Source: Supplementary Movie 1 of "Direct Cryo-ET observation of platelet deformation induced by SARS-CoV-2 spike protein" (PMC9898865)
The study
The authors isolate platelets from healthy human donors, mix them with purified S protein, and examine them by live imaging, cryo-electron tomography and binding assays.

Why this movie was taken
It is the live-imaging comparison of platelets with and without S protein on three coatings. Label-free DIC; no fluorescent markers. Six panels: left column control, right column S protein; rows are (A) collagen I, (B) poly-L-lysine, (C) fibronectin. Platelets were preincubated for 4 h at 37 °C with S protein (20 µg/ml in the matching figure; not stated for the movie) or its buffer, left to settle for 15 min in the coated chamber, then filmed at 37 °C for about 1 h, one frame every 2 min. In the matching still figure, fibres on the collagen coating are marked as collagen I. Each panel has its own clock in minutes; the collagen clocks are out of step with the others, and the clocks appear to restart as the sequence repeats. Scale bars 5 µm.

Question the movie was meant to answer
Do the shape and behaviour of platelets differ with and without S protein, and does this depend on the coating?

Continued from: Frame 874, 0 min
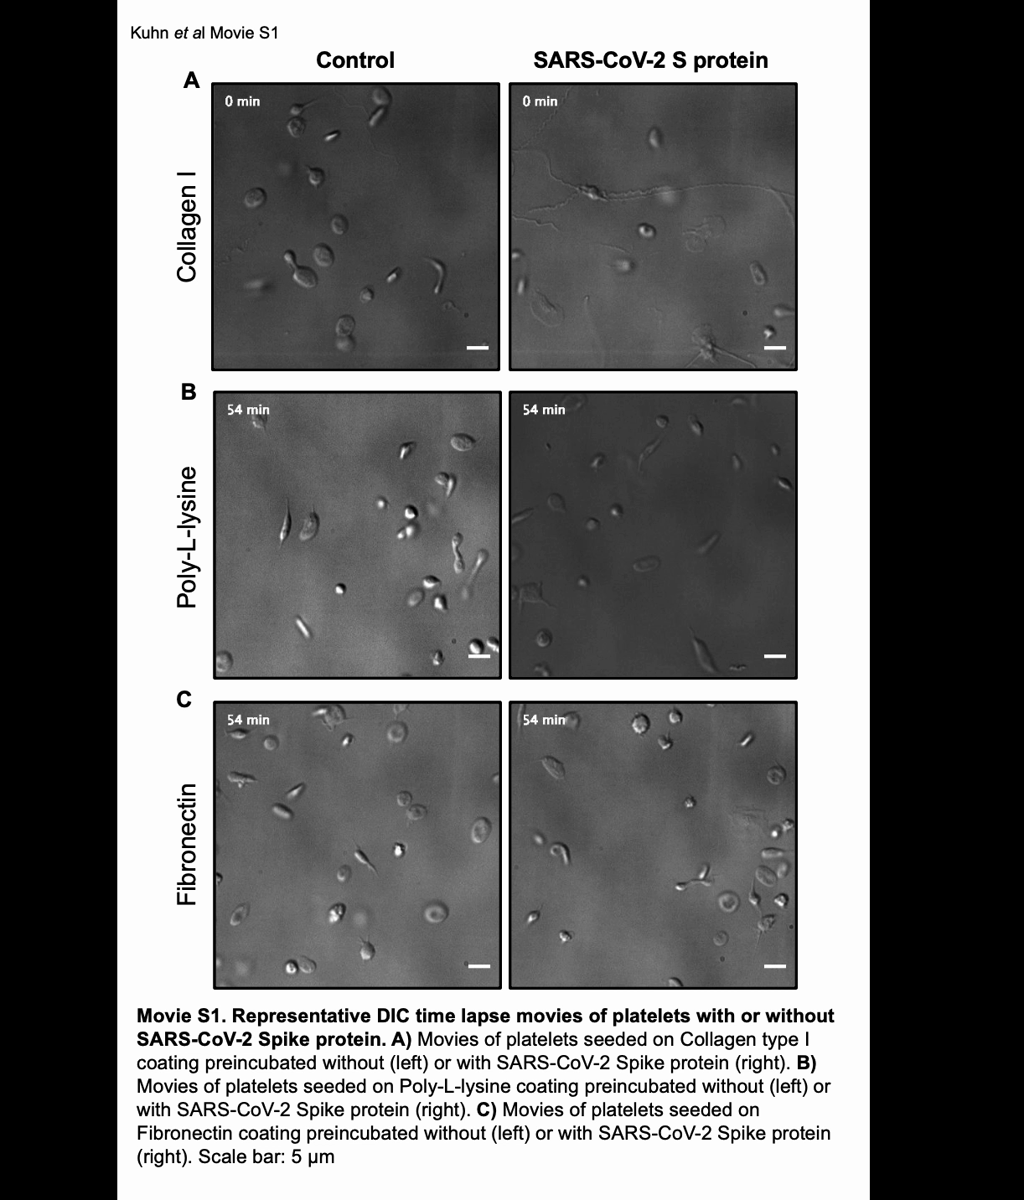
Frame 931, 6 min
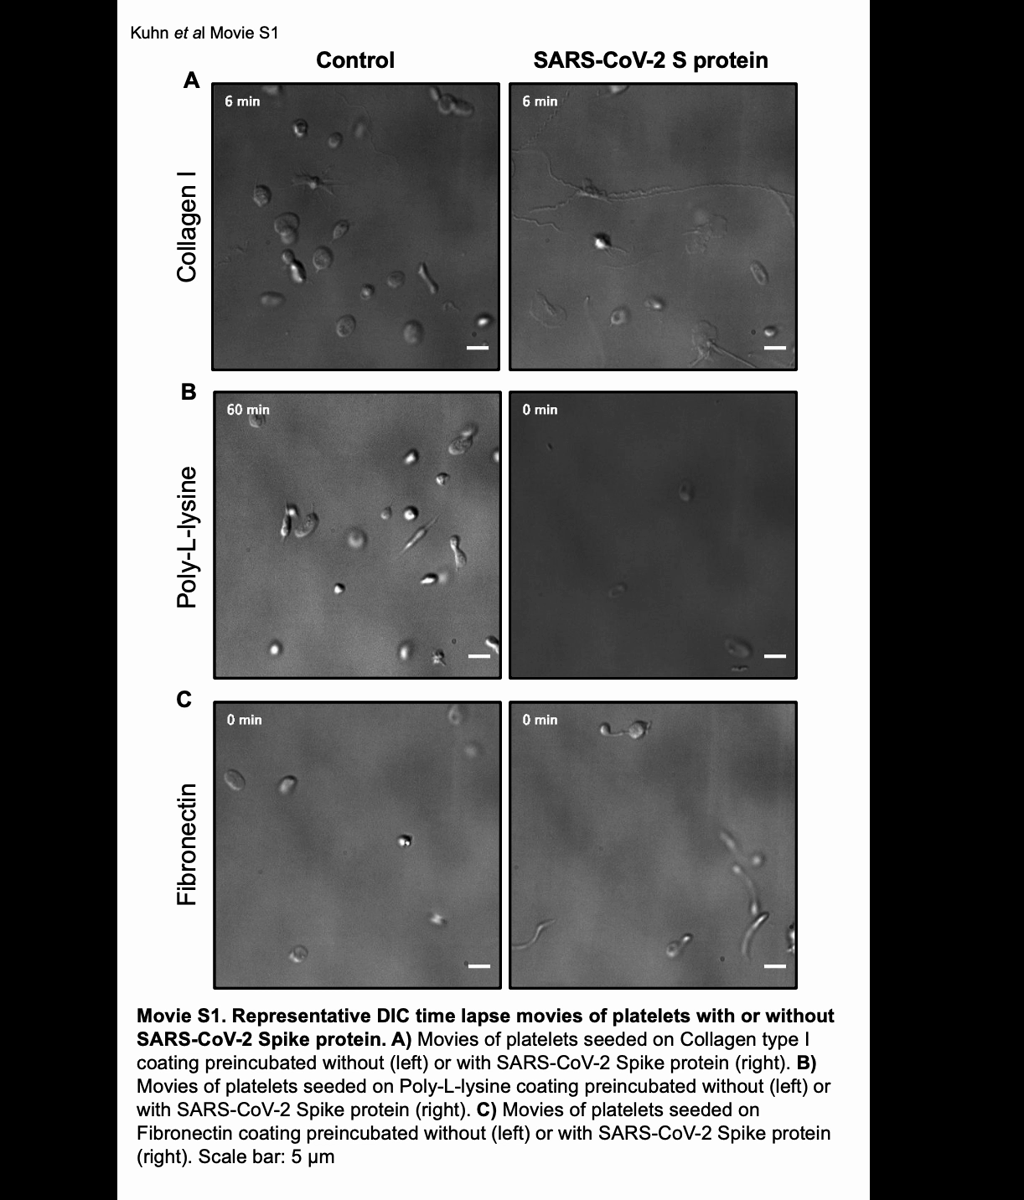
Late activation is not confined to collagen. On poly-L-lysine without S protein, the oval bends gradually into a crescent by 58 to 60 min. Its spindle neighbour keeps its slender form, and the raised body at its tip at 60 min is a small platelet newly beside it, not the spindle contracting. The control dumbbell ends at about 8 µm.

With S protein, the angular cell on poly-L-lysine keeps its site from 54 to 60 min, favouring activation in place over exchange. Its thin process is already there at 54 min, before rounded platelets lie against the cell at 56 min, and is several micrometres long at 58 and 60 min. That order favours a filopodium over a tether pulled by the contact. A wavy, elongated platelet changes place and orientation by 60 min, if it is one cell, fitting weak attachment.

On fibronectin, one of two touching control platelets sprouts points, probably through integrin signalling to actin, and the tailed control platelet regrows its tail by 58 min. With S protein, the spread sheet's outline is lost and raised bodies occupy its site, by retraction or later arrivals. These sequences then restart, so their emptier fields are not detachment.

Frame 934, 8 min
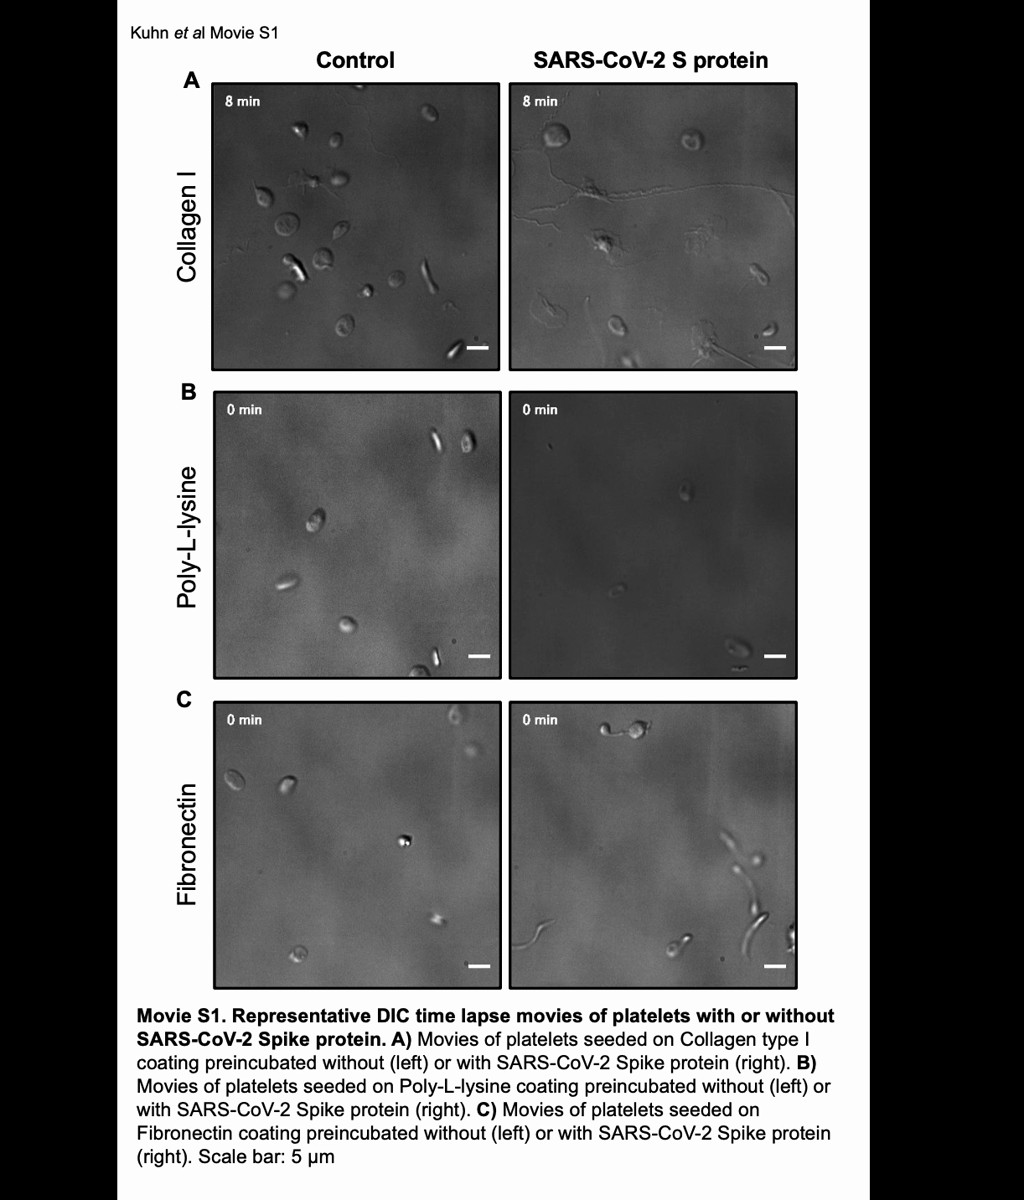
Collagen-bound platelets are moving from filopodia toward spreading, probably as GPVI and α2β1 signalling shifts actin assembly toward a flat edge. The control platelet with long processes at 6 min is lower and fainter by 8 min, while a neighbouring disc draws out a pointed tip. The straightened control platelet loses its narrow waist and becomes a more even rod, so that waist was not a step toward division into two lobes; rolling may contribute.

With S protein, the raised platelet held against a short strand since 2 min becomes lower and irregular by 8 min, with a thin, ruffled rim around its bright centre. The bright centre inside the new rim favours one body flattening over a loose cell leaving. On collagen IV, platelets likewise pass through a filopodial phase of a few minutes before lamellipodia [PMC7281675]; here the rim appears within 2 min of a compact, nearly rounded form. A smooth oval elsewhere becomes notched, probably beginning its own activation, and two rounded platelets arrive.

The poly-L-lysine control has restarted, so its return to smooth ovals and rods is not recovery.

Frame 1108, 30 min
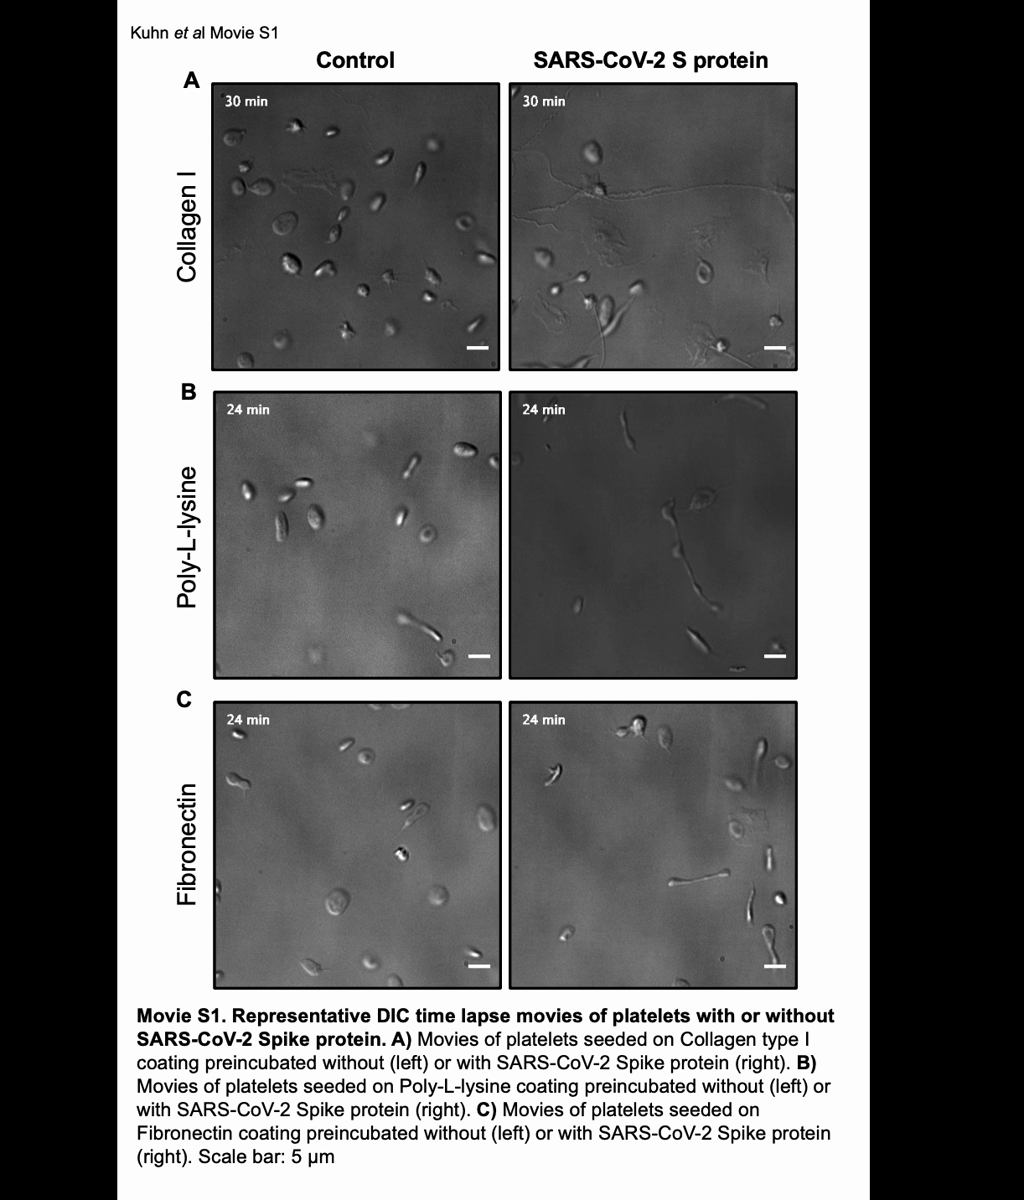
Smooth, adherent control platelets can wait many minutes on collagen, then activate quickly. One disc keeps its place and round outline to 22 min, has a small bright tip at 24 min, is compact and rough at 26 min, and has radiating points by 28 min. GPVI and α2β1 signalling probably builds until calcium release and actin assembly switch on abruptly; in other work, calcium raises dynein activity so that the marginal band slides and expands within the cell, helping to round it [PMC6678703]. The curved neighbour is already tapered by 16 min, so its remodelling precedes its contraction by about 10 min.

Elsewhere, elongated platelets appear already formed. The control dumbbell on poly-L-lysine is absent at 22 min and complete at 24 min, favouring late settling over growth in place. With S protein there, a paddle- or dumbbell-like cell is present by 10 min. The long strand at 20, 22 and 24 min has the same order of swellings, so it is one drifting body despite a second elongated cell nearby.

On fibronectin with S protein, the dumbbell that has pivoted on one end since 2 min is held at both ends from 20 min, so it is relocation, not new elongation.

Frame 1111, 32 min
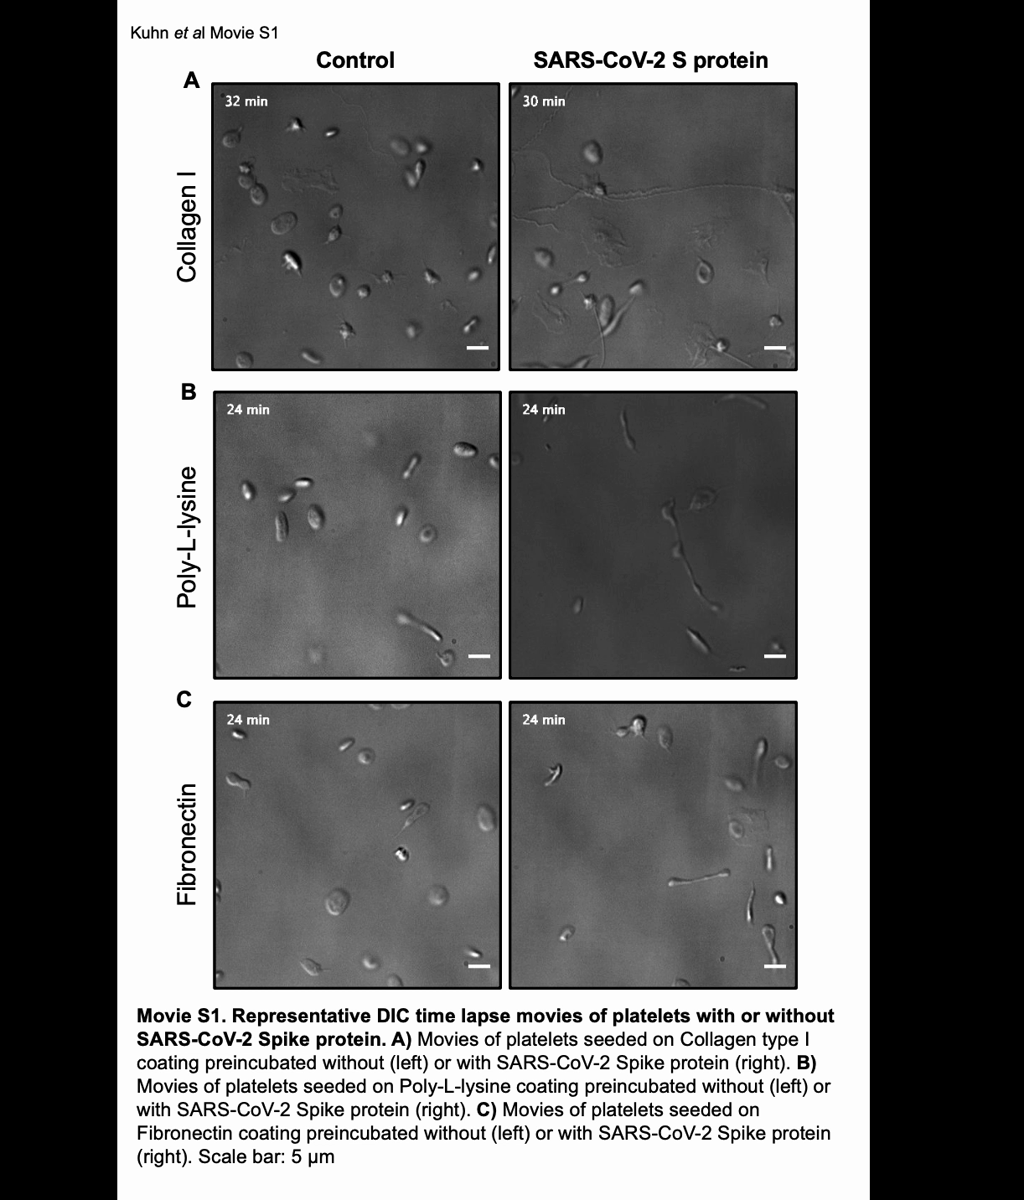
Control platelets on collagen show contraction, filopodial growth and loose attachment within the same 2 min. The rough-edged oval narrows into a ridged body with points along one side and a tail; tipping onto its edge could explain part of the narrowing, but the sharper points suggest actin assembly with myosin contraction, probably downstream of GPVI. A pointed oval nearby draws into a smaller body that keeps fine tips, and a small spiky cell holds longer processes at the same site. The flattened sheet stays put.

Smooth platelets are less secure. Two ovals beside a spiky cell rearrange into a short row against it, perhaps adhering to it, though contact alone does not show bonding. A folded cell disappears while a smooth disc appears close by, either by unfolding and moving or by exchange. One pointed cell also appears at an empty site, so not every spiky platelet need activate where it is first seen.

The other five panels have not advanced.

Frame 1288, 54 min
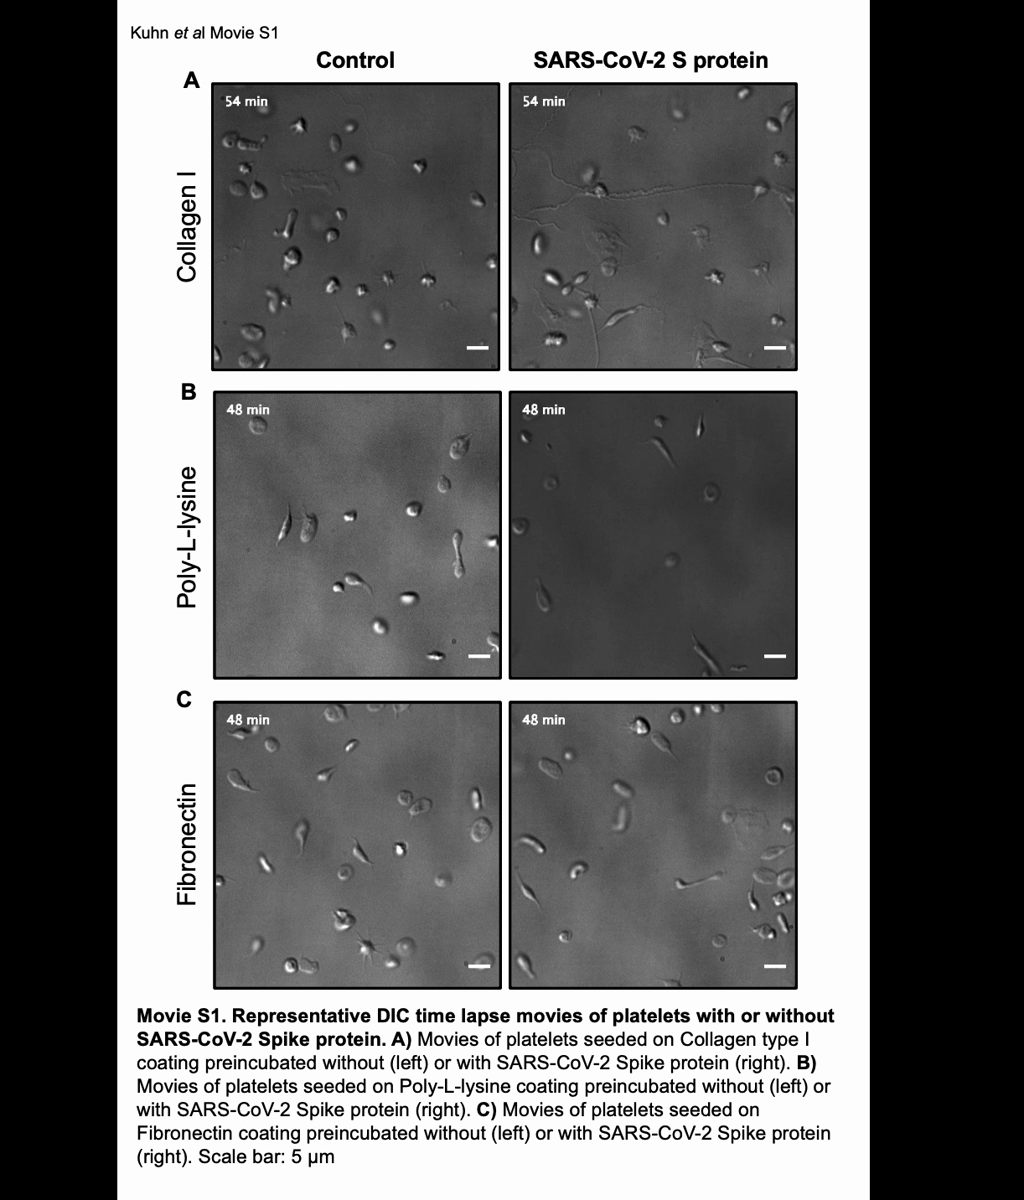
Control platelets on the two coatings other than collagen also move into filopodial activation, but more slowly. On poly-L-lysine, an oval that is smooth at 28 min has a thin process by 30 min, and the process points in different directions up to 48 min, as if the cell turns about a small contact while extending and retracting it. The spindle's oval neighbour also gains small points by 46 to 48 min. Charge alone should give little signal, so adsorbed plasma protein or released ADP probably contributes. On fibronectin, a disc that is smooth at 44 min is rough at 46 min and star-shaped at 48 min, so once triggered the change is quick there too.

With S protein on fibronectin, a narrow, hooked platelet at 24 and 26 min opens into a ruffled, irregular cell by 28 min and is a smoother oval by 44 min. It keeps its site, so folding or tipping of an adherent cell is reversible.

The control dumbbell lies well away at 24 min, but at 26 min one end is already at the lasting site, and by 28 min the rest has swung round it. Arrival followed by pivoting on one contact fits best.

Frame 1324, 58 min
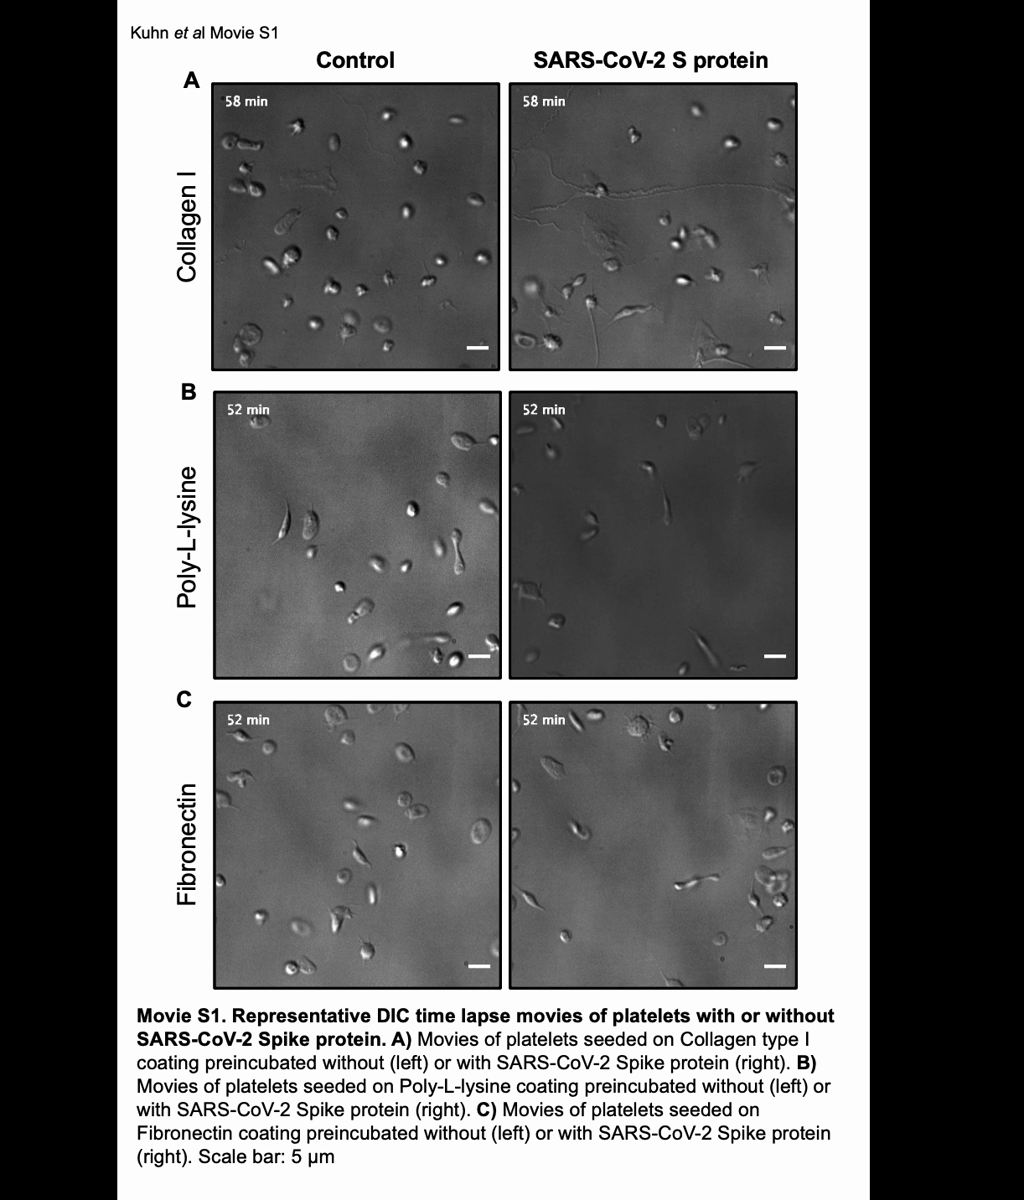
Filopodia prove reversible in control platelets on fibronectin. The star-shaped cell at 48 min loses its long processes by 50 min and stays compact, with only short points, at 52 min. Actin disassembly and myosin contraction could retract them, perhaps after weak integrin contacts let go. Its ruffled neighbour becomes narrower and angular over the same interval, though overlapping cells may have left. A spiky outline is therefore not a one-way step to spreading.

With S protein, another platelet on fibronectin does progress. Its raised, spiky body opens into a disc by 50 min and is flatter and broader at 52 min, probably as integrin-driven actin assembly extends its margin between the filopodia; a loose cell leaving could explain some of the lost height.

On poly-L-lysine, the control oval with a process now carries it at one pointed end, at 50 and 52 min. It has held the same site in most frames since 30 min, so it has probably turned about its contact rather than lost and replaced its filopodia, although exchange with passing platelets cannot be ruled out.

